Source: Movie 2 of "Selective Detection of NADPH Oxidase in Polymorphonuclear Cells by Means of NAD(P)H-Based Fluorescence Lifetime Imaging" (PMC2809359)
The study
The authors image the natural fluorescence of the coenzymes NADH and NADPH in living mouse bone-marrow neutrophils (polymorphonuclear cells, PMNs). They ask whether its lifetime can be used to study NADPH oxidase, the enzyme complex that makes reactive oxygen species against the fungus Aspergillus fumigatus.

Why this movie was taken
To follow the lifetime over time in unstained PMNs mixed with an unstained fungal hypha (ribbon-shaped) at 37°C. Two-photon excitation at 760 nm, detection near 460 nm, time-gated lifetime imaging. Each pixel's decay is fitted with a short component (free NAD(P)H) and a long component (enzyme-bound NAD(P)H). The movie maps the lifetime of the enzyme-bound component: colour reports lifetime, overlaid on grey-scale fluorescence intensity. Colour is not a stain. Cells and hypha both have NAD(P)H signal. Single panel, 30 frames, 60 s apart, about 30 min. No colour key, clock or scale bar in the frames.

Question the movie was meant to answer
Does the enzyme-bound NAD(P)H lifetime in PMNs change over time in the presence of a hypha, and if so, in which cells, where and when?

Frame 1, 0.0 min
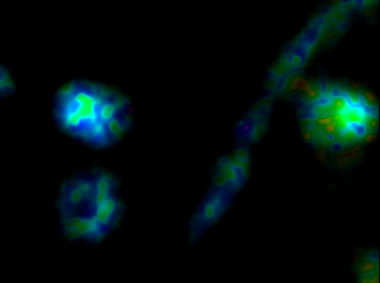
Neutrophils kill hyphae too large to engulf partly by assembling NADPH oxidase: cytosolic subunits join the membrane-bound flavocytochrome, which passes electrons from NADPH to oxygen to make superoxide. The pentose phosphate pathway replenishes the NADPH. Bound NAD(P)H decays at a rate set by its protein partner. In other work, phagocyte oxidase activation lengthens the bound lifetime, toward about 3.6 ns from the 1.5 to 2.5 ns of metabolically active cells (PMC5979388). NADH and NADPH have nearly the same emission, however, and many dehydrogenases bind them, so without a colour key a shift here would not identify the oxidase by itself.

At the start, a segmented-looking hypha runs between one neutrophil, cut off by the field edge and lying against the hypha or very close, and two rounded neutrophils standing apart. The separate pair already differ: one has a strong NAD(P)H signal, the other a weaker one around a dim centre, probably the nucleus. Their bound lifetimes resemble the hypha's, whereas the hypha-adjacent cell carries an additional lifetime class in scattered patches and near the contact side. That may reflect early activation, but a partly visible cell in the far corner shows it too, with no hypha in view beside it. Fits in dim rims are also less reliable. This is therefore a heterogeneous baseline; whether contact changes the lifetime needs the later frames.

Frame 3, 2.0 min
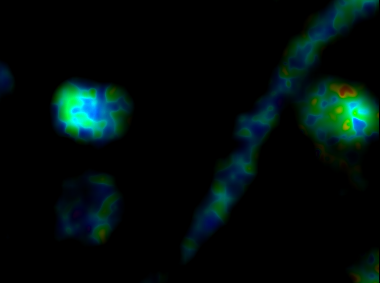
The separate, strongly fluorescent neutrophil begins changing the state of its bound NAD(P)H although no hypha touches it in view. At the start about 60% of the cell lay at one end of the lifetime range; by 2 min about a third does, and mid-range lifetimes have grown from about 14% to a third. Its signal stays strong, so poor fits explain this less easily. Its coenzyme may be changing enzyme partners, though two minutes could still be ordinary fluctuation.

Its weaker neighbour loses NAD(P)H fluorescence at each minute, to about half, so bleaching or field-wide dimming is not enough to explain it. That cell could be oxidising or losing coenzyme, or leaving the focal plane. A focus change is plausible because more of the hypha's far end becomes visible over the same two minutes, although tip growth could also contribute.

The hypha-adjacent neutrophil keeps its additional lifetime class, but the patches move each minute: those near the contact fade, and a larger one now lies along another edge. A fixed oxidase site at the contact would hold its place better. Moving organelles or fit noise are likelier, although most oxidase membrane subunits in neutrophils reside in granules (PMC9329797), so moving patches do not rule it out. A faint projection now trails from this cell's side away from the hypha, possibly a cell process.

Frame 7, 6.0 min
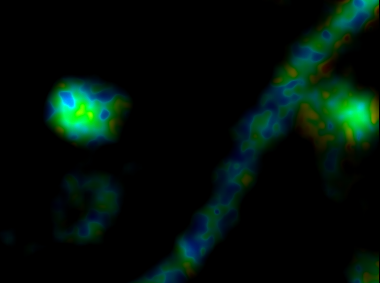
The hypha-adjacent neutrophil appears to spread onto the fungus. At 2 min a dark cleft still separated most of the two; a faint bridge appears at 3 min, and by 4 to 6 min a broad, dim sheet spans the cleft, while the strongest NAD(P)H signal stays in the visible part of the cell away from the hypha. Signal in the cleft rises about sixfold, far more than in the nearby hypha. This is probably an actin-driven lamella, thin and so holding little coenzyme per pixel, although a focus change over the same minutes may help reveal it. In other work, neutrophils use the receptor CR3 (Mac-1), which recognises wall β-glucan, to kill hyphae (PMC5986955).

The cell's additional lifetime class now gathers in that sheet, small at 4 and 5 min and covering about a third of the hypha-facing side at 6 min. Bound coenzyme may be changing partners near the contact, but weak signal makes this fit uncertain, and similar patches flicker along the hypha.

The separate bright neutrophil continues its shift without contact: mid-range lifetimes fill about half of it by 6 min, and its former dominant class falls to about 16%. The change in bound coenzyme is therefore not confined to the cell on the fungus.

The weaker neutrophil nearly vanishes at 3 min, then partly returns as a ring around a dark centre, so steady coenzyme loss does not fit; focus drift fits better. The hypha's far end also rejoins a segment already faintly visible at 2 min, arguing against tip growth.

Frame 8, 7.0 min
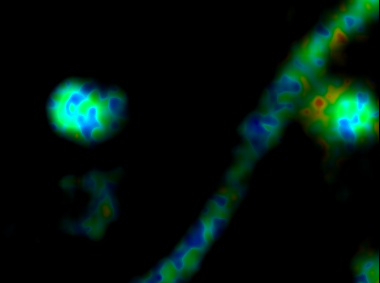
The hypha-adjacent neutrophil keeps its grip on the fungus, and its additional lifetime class stays on the hypha-facing side for a fourth minute. Within that sheet, the class shifts from the dim lower edge to the middle of the bridge and up against the brighter cell body, where it becomes more extreme. A dim-rim fit error alone explains this less well, so bound coenzyme may be changing partners near the contact, as an assembling oxidase could cause. Granules or mitochondria moving into the sheet could also do so, and a comparable patch on the hypha's edge, beyond the visible cell, still urges caution.

The cell's strongly fluorescent body instead gains patches at the opposite end of the lifetime range. The separate bright neutrophil gains them too while losing most of its rim patches, so this change does not need contact. The trailing projection fades, through retraction or focus drift, and the weaker neutrophil's ring opens on one side.

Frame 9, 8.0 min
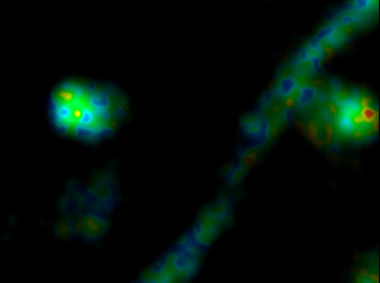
The hypha-adjacent neutrophil stays spread on the fungus, its dim sheet still bridging the two, but its additional lifetime class is no longer concentrated at the contact. The extreme patch in mid-bridge is gone, leaving fainter ones along the sheet's lower margin, while a new extreme patch appears in the strongly fluorescent body, on the side away from the hypha. Signal is ample there, so a dim-rim fit error is unlikely, although the patch lies where the field cuts the cell.

The separate bright neutrophil also gains two small patches of this class in its bright interior, and the partly visible corner cell gains some too. Hyphal contact is therefore not needed. Soluble signals, moving mitochondria or shared fit fluctuations could all contribute. The opposite-end patches I noted in the attached cell's body vanish within this minute, so they look like flicker.

This weakens my case for partner exchange localised at the contact; persistence in the body would be more telling. The weaker neutrophil's open ring becomes a faint, filled patch, again consistent with focus drift. The hypha's middle stretch now dims sharply while its far end stays strong, through the hypha curving out of the focal plane or a local drop in coenzyme.

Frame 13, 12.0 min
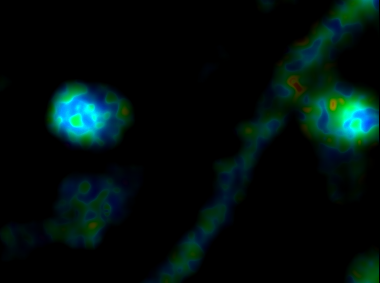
All the visible neutrophils change the state of their bound NAD(P)H together between 9 and 10 min, whether or not they touch the hypha. The separate bright cell swings back from mid-range to opposite-end lifetimes, near the mix it had at the start. The weaker and corner cells move the same way, and the attached cell less fully: its extreme patch is gone by 10 min, opposite-end islands appear in its bright body, and its additional class roughly halves. The shift lasts through 12 min in both bright cells, so it is not the flicker I saw at 8 min. The hypha as a whole does not follow, which argues against simple instrument drift. Bound coenzyme is probably being redistributed among dehydrogenases, through a shared soluble signal or perhaps light stress; contact-triggered oxidase assembly alone would not explain it. Additional-class patches still flicker near the contact.

The hypha's middle stretch fades to a near-gap at 9 to 10 min between two visible ends, then refills at 11 min. Such quick recovery favours focus movement over coenzyme loss.

The attached cell's bridging sheet stays strong to 11 min, then dims sharply at 12 min. Faint extensions appear beside the attached and weaker neutrophils from 10 to 12 min. They could be spreading lamellae, but their near-simultaneous appearance also fits a focus change.

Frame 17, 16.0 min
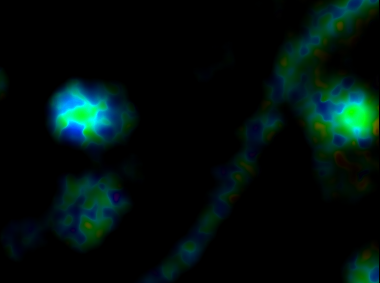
The two strongly fluorescent neutrophils now part ways, so the shared shift I described at 12 min did not last in both. In the attached cell's body, opposite-end lifetimes break into small islands by 14 min, and by 16 min the brightest cytoplasm is almost uniformly mid-range. The separate cell keeps broad opposite-end areas throughout, despite a mid-range band from 15 min. A lasting field-wide cause, such as light stress or a soluble signal, now fits less well unless the cells recover differently. Hyphal contact may be altering which enzymes hold the attached cell's coenzyme, but with one cell of each kind, ordinary variation explains this equally well.

The attached cell's sheet thins at the hypha at 13 min and returns from 14 min only as a faint bridge, with about a quarter of its signal at 4 to 11 min. It may have partly withdrawn, or moved out of focus. Additional-class patches intensify along its flank at 15 min but fade there by 16 min, so they still show no stable oxidase site. Its side extension comes and goes, so I cannot yet call it a lasting process.

The hypha fades from 13 to 15 min, most at its far end, and partly recovers at 16 min, while the weaker neutrophil brightens and shows an extension on each side. These opposite changes suggest the focal plane is moving from the hypha toward that cell.

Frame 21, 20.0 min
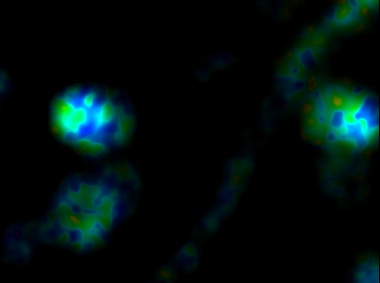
The attached neutrophil does not hold the uniform mid-range lifetime it had at 16 min. Opposite-end patches return through its bright body at 17 and 18 min, retreat mainly to one outer edge at 19 min and are broad again at 20 min. The separate neutrophil keeps reshuffling the same two classes, so the divergence I described at 16 min was probably ordinary fluctuation, not an effect of contact. Minute-scale organelle movement or fit noise could produce it. Small additional-class patches recur on the attached cell's hypha-facing side, but they keep changing place and cover less of the cell than at 6 to 8 min, so a stable oxidase site is still not shown.

The hypha continues its uneven fade: after recovering at 16 to 17 min it dims again beyond the contact from 18 min, leaving a near-gap by 20 min while the far end weakens too. Neutrophil damage could deplete hyphal coenzyme, but a similar gap at 9 to 10 min refilled within a minute or two and the weaker neutrophil keeps brightening, so a focus change is likelier.

The weaker neutrophil's dim lobe grows toward its bright neighbour, with faint signal now spanning the gap between them, probably a spreading lamella. It keeps its process on the opposite side.

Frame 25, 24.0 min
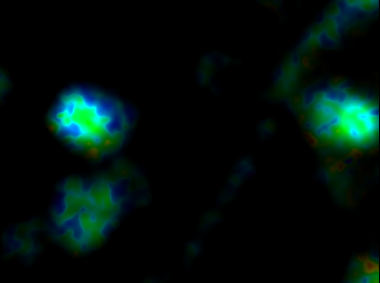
All the visible neutrophils swing to mid-range bound lifetimes by 24 min, whether or not they touch the hypha. The attached cell's opposite-end patches shrink after 22 min, leaving its brightest cytoplasm nearly uniform at 23 to 24 min. The separate bright cell and the weaker cell are at their most opposite-end at 22 min, over half their area, then reverse within two minutes; the partly visible corner cell turns the same way from 22 min. Bound coenzyme may be changing partners in all of them through a shared soluble signal or light stress, but a similar episode in the attached cell at 16 min soon reversed. The hypha keeps mixed lifetimes and does not join the swing, so a uniform drift of the fit is less likely. Additional-class patches reach the corner and separate cells too, so they still mark no contact-specific oxidase site.

The hypha's far end fades to faint fragments while its stretch up to the attached cell stays visible. Local coenzyme loss or tilt out of focus could explain this. A faint arc, clearer from 22 min between hypha and separate cells, is possibly another neutrophil entering the focal plane.

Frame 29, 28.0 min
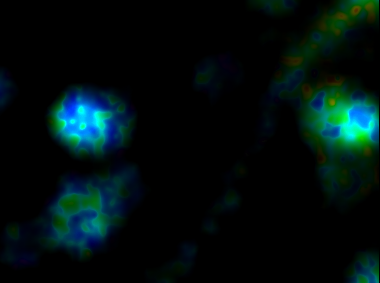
The separate bright neutrophil reverses the mid-range swing I described at 24 min. Its bright interior moves to opposite-end bound lifetimes in steps, mixed at 25 min, dominant by 27 min and still so at 28 min, with only small mid-range islands left. The attached neutrophil follows later and less fully, from small patches to a large one in its bright body at 28 min. Bound coenzyme may be passing between dehydrogenases as metabolism fluctuates; since the cell without visible hyphal contact shifts more, contact-driven oxidase assembly explains this poorly.

Additional-class patches multiply at 28 min along the hypha, while those around the contact stay about as frequent as at 26 and 27 min and still change place. Their appearance in the fungus argues against neutrophil oxidase as the sole source, and one frame of dim signal could be fit noise.

The hypha's far end returns at 25 min, almost vanishes by 27 min and reappears at 28 min, as the weaker neutrophil's process also fades and returns. This favours focus drift over the local coenzyme loss I considered.

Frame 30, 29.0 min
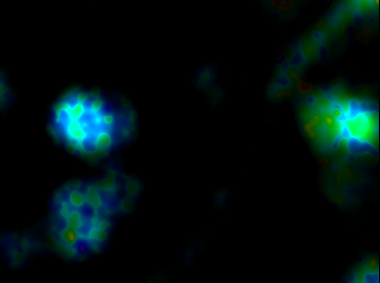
The attached neutrophil reverses within one minute: the brightest part of its body, which held a large opposite-end patch at 28 min, is now mid-range with opposite-end lifetimes around it. My suggestion that it was following the separate bright cell therefore does not hold. That cell keeps much of its opposite-end interior, although mid-range areas grow along one side. Moving organelles, brief metabolic fluctuations or fit noise could cause such fast reshuffling.

Most additional-class patches along the hypha disappear, so their increase at 28 min was probably noise in weak signal. A few remain in the attached cell's dim flank near the hypha, but one also appears in the weaker neutrophil, whose lobe now joins its bright neighbour by the strongest bridge yet. The hypha's far end fades again, consistent with focus drift.

Over 29 minutes, bound lifetimes fluctuate in every neutrophil. The attached cell does show one lasting change: its additional class covered about 13% of it up to 9 min and about 4% afterwards. That fall came with a shift in neutrophils away from the hypha and as the focal plane moved off the fungus, so I cannot tie it to contact. NADPH oxidase may be active there, but this movie alone does not separate it from other enzymes that bind the coenzyme.

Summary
Neutrophils attack large hyphae by spreading on them and assembling NADPH oxidase, which spends NADPH to make superoxide. The bound lifetime reflects which enzymes hold NAD(P)H. In other phagocyte work, oxidase activation lengthens it toward about 3.6 ns (PMC5979388), but other enzymes also set it.

At 0 min one neutrophil, cut by the field edge, lay against or very near the hypha, already carrying an additional lifetime class that was rare in the two separate cells. By 4–6 min it had bridged the gap with a dim sheet, probably a lamella, where this class gathered, covering about a third of the hypha-facing side at 6–7 min. The bridge stayed strong to 11 min and was faint after 12 min. The class covered about 13% of the cell up to 9 min and about 4% afterwards.

The separate bright cell moved from opposite-end to mid-range lifetimes by 6–9 min. Between 9 and 10 min all the visible neutrophils shifted toward the opposite end. They swung mid-range by 24 min, and the separate bright cell reversed again by 27 min. The weaker cell faded by 3 min, then brightened, spread and bridged to its bright neighbour. The hypha dimmed beyond the contact from 8 min, with partial recoveries. Hypha and weaker cell changed in opposite directions, so focus drift probably dominates these intensity changes.

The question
Partly. The bound lifetime changes over minutes in every neutrophil, with or without visible hyphal contact. The best case for a contact effect is the additional class in the attached cell: concentrated in the bridging sheet at 6–7 min, then lastingly scarcer from 10 min. That could be a burst of local oxidase assembly. Against it, the patches move, the corner cell shares the class with no hypha in view, patches appear in the hypha itself, and the fall follows the focal plane leaving the fungus. The shifts at 9–10 and 22–24 min occur in neutrophils away from the hypha too, but not in the hypha as a whole, suggesting a shared neutrophil response more than instrument drift. Without a colour key I cannot say which class is longer. Neither a pre-contact baseline nor an oxidase-inhibited control is shown.

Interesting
Neutrophils change their bound lifetimes together while the hypha does not (9–10 and 22–24 min). A diffusible signal or shared light stress could synchronise them. I am fairly sure of these two episodes, less so of their cause, because between them the cells often differ. Imaging neutrophils without a hypha, at lower light dose, would test it.

The attached neutrophil keeps its strongest NAD(P)H signal away from the hypha while a dim sheet faces it (4–11 min). Mitochondria may stay in the body; in zebrafish neutrophils they do not necessarily enter protrusions (PMC5897731). The cell is cut by the field edge, so I am only moderately sure of the asymmetry; whole-cell z-stacks with mitochondrial and membrane labels would test it.

The weaker neutrophil spreads without visible hyphal contact, showing a process on one side and a lobe that joins its rounded, brighter neighbour (from 11–12 min, joined by 16–18 min). Priming or cell-to-cell signalling could explain this. I am moderately sure of the extensions, but rising focus could merely reveal them; volume imaging with LTB4-receptor blockade and hypha-free controls would test it.

